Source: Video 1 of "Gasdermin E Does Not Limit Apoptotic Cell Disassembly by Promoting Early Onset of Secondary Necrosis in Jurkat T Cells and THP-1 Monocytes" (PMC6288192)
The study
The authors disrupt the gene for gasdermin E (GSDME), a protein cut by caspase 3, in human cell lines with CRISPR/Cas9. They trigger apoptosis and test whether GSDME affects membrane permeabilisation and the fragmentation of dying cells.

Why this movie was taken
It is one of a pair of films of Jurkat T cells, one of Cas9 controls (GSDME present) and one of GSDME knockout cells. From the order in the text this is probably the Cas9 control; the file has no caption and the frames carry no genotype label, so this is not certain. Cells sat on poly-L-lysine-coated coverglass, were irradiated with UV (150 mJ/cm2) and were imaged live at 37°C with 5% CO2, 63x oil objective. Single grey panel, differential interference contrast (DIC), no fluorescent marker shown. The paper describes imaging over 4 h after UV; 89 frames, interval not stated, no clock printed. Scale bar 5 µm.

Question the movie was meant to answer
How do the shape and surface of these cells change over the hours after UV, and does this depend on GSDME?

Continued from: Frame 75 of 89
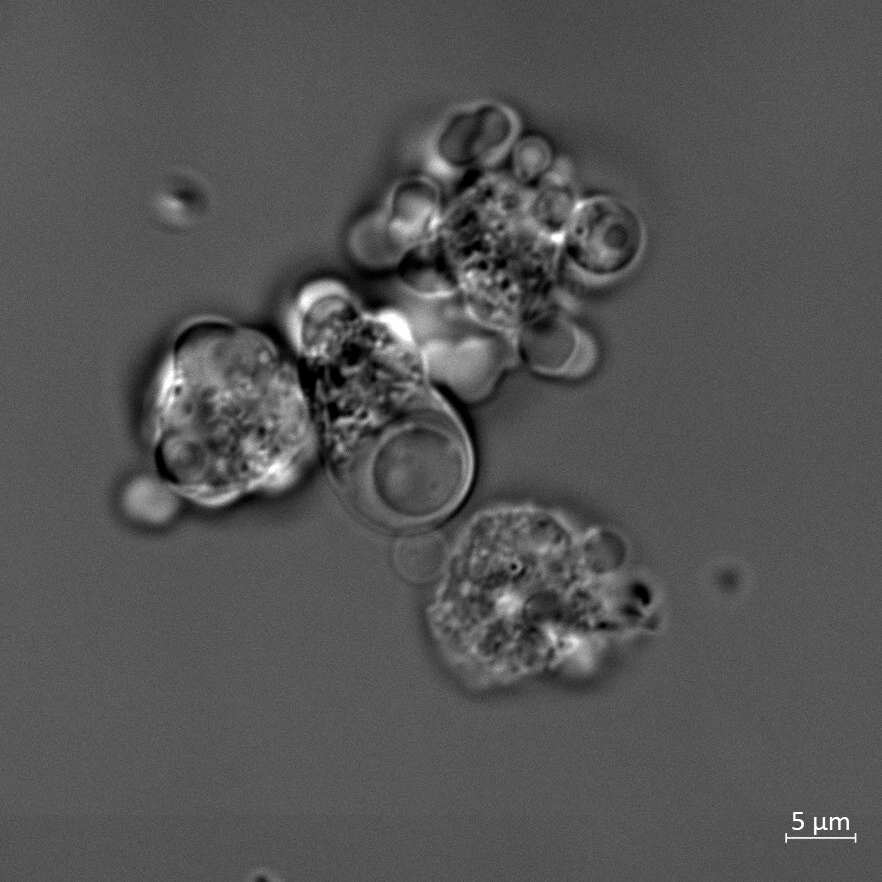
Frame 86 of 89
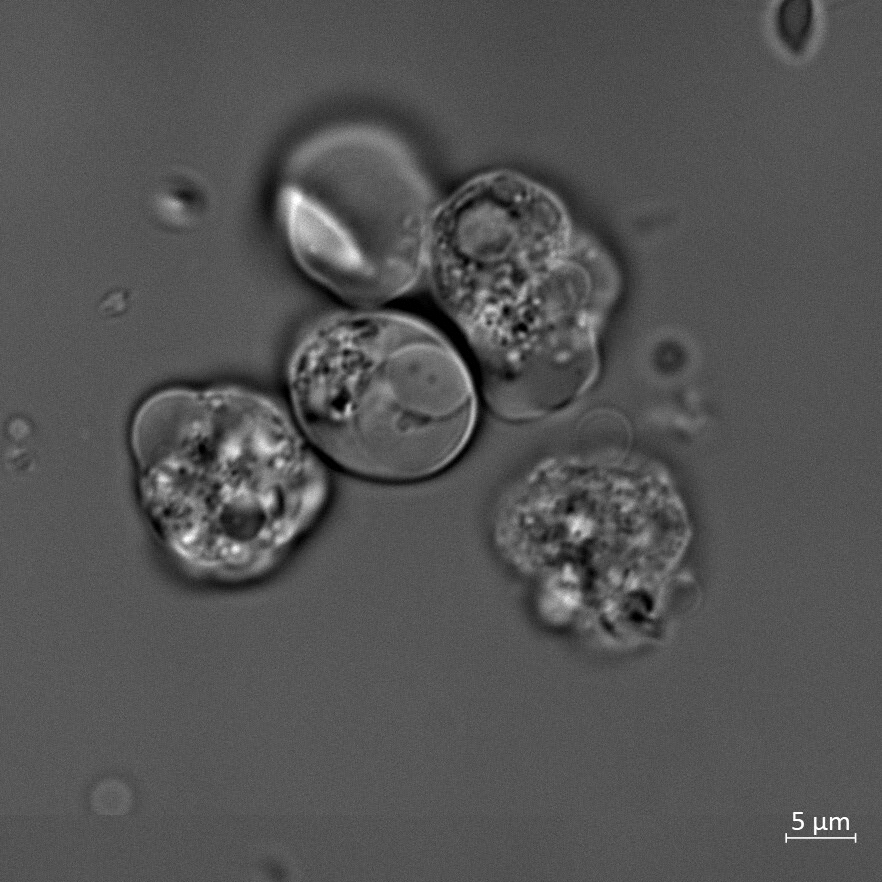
The neighbouring cells are now losing their lobes and rounding up, probably because ATP-dependent contraction is fading and membrane tension or water entry takes over. The pair's upper cell goes first: it shortens by frame 79 into a smooth ovoid, now about 13 by 12 µm. Much of this could be rounding at similar volume, so swelling is not established. Its organelles stay gathered in a cap opposite the clear compartments, even without a neck to hold them back.

The most active cell keeps many lobes through frame 82, then by frame 86 shows one smoother, granular body with broad bulges. The lobes were probably still connected and flowed back or fused, although some may have detached. A nearly organelle-free sphere beside it, 11-12 µm across, has been visible as a blurred body since frame 76 and is probably its balloon, which makes an earlier burst unlikely. A lens-shaped area in it could be an inner compartment or two overlapping lobes.

The edge cell also trades blebs for broad, shallow bulges. The isolated cell remains ragged and granular without regaining its smooth rim, further supporting rupture.

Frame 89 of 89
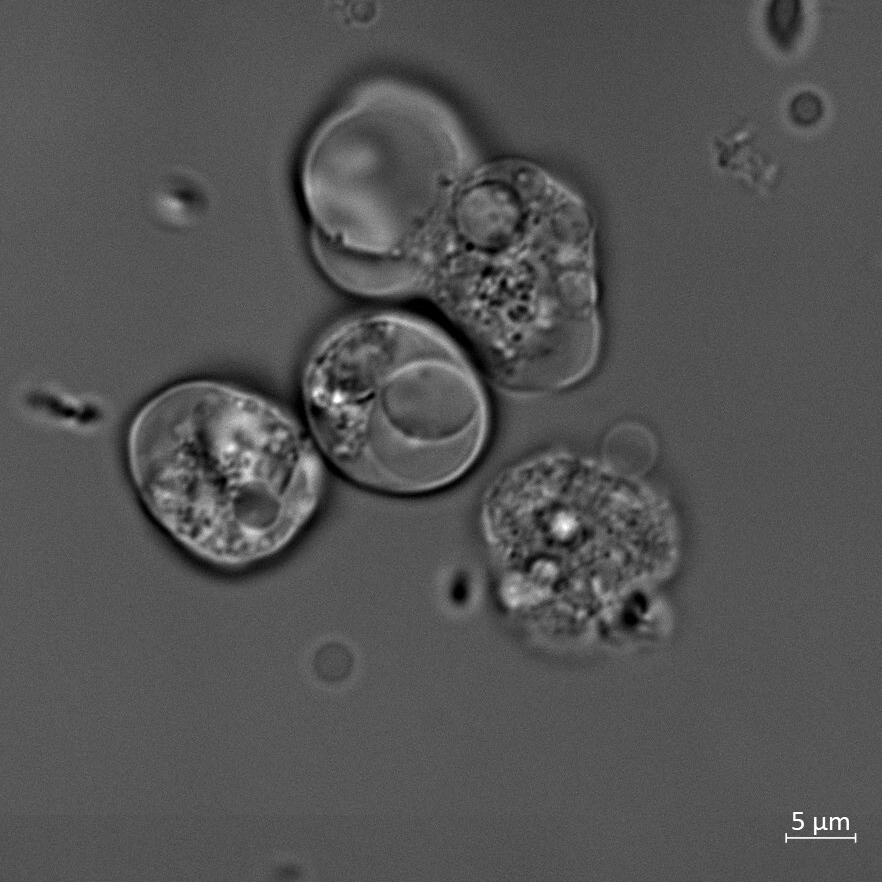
The surviving cell bodies are finishing their rounding, probably because cortical contraction is fading and membrane tension now sets their shape. The edge cell loses its shallow bulges by frame 89 but stays near 13-14 µm, so it smooths without clear swelling. The pair's upper cell becomes almost circular at about 13 µm, with organelles still capped opposite its sharply bounded inner compartment.

The most active cell's side lobes merge into a broader outline. Granular material reaches into the contact with its balloon, so the two are probably still continuous. A pale lobe now emerges beneath the balloon, so the lens-shaped area was probably two overlapping lobes rather than an enclosed structure.

The isolated cell remains ragged and granular beside a 4 µm, nearly empty vesicle, consistent with earlier rupture. The film thus shows asynchronous blebbing, ballooning and rounding, with one probable lysis. Whether GSDME drives any of this needs matched genotypes, many cells and a permeability dye.

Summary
UV-damaged Jurkat cells probably die through caspase 3, which in other work activates ROCK1-driven contraction (PMC8087448) and can cut GSDME (PMC5216131). If the film spans 4 h evenly, a frame is about 2.7 min. At frame 1 all cells are smooth-edged or spiky, with working actin. They then die asynchronously: blebbing starts in the isolated cell at frame 15 (about 40 min into the film), the pair's lower cell at 25 (about 1.1 h), the upper cell at 44 (about 2 h) and the most active cell at 52 (about 2.3 h). Each switches within a frame or two, usually after withdrawing protrusions or rounding. Contraction probably drives fluid cytoplasm into lobes, while organelles lag behind. Lobes spread, then often regather; the most active cell inflates a 10 µm balloon at frame 57. The isolated cell is round and quiet at frames 60-69, no wider than about its living size of 16 µm, then loses its smooth rim at frame 70, probably by rupture. By frames 86-89 the other recognisable bodies have smoothed and rounded, probably as contraction fades, without proven swelling.

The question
The movie answers the first half partly and the GSDME half not at all. Cells lose spikes and contract (frames 14, 43 and 51-52), bleb (15, 25, 44, 52), form changing lobes and balloons (31-34, 57-59, 69), then round up (79-89). One probably lyses: its smooth circle at frame 69 has no rim at 70, is a ragged granular mass by 73 and stays so at 89. Only four cells are followed from intact to dying, drift and rotation blur some identities, and no dye reports permeability. The genotype is only presumed to be Cas9 control. In the companion film, presumably the knockout, cells also bleb, balloon, regather and round, and the roughly ten bodies in view at its end still have smooth rims. One probable lysis here against none seen there is too few to assign to GSDME. Other studies disagree: losing GSDME favoured break-up into small bodies in one (PMC5216131) but did not change secondary necrosis in HeLa cells (PMC12697764). Smooth-rimmed cells could already be leaky.

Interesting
1. Fragmentation looks reversible. Spread lobes at frame 38 become one mass by 39-41, and the most active cell's lobes regather between 82 and 86. The companion film shows the same more clearly, with lobed cells becoming smooth and round. Cytoplasmic bridges may persist, so single time points could overcount apoptotic bodies. Fairly sure it happens, less sure for the frame 38-39 case; test with 3D membrane imaging and photobleaching of cytosolic GFP.

2. Dying cells separate organelles from clear cytoplasm. Boundaries appear in the balloon (frame 59) and the upper cell's lobe (70), and organelles are still capped at frame 89, after the neck opened. Old cortex may act as a sieve at first, but something else must hold the cap later. The separation is clear, the mechanism a guess; test with actin, mitochondrial and membrane markers, plus actin disruption after blebbing begins.

3. The isolated cell probably ruptured from a quiet, round state without marked swelling, about 55 frames after it began to bleb, while the most active cell's balloon apparently survived. Rupture may need a separate step from blebbing or ballooning, such as NINJ1, an executioner of membrane rupture in other work (PMC12401683). Time alone may not decide it: if the edge cell is the pair's lower cell, it keeps its rim 64 frames after blebbing began. Low confidence, from one cell; test with a permeability dye and volume imaging in many cells, aligned to bleb onset.

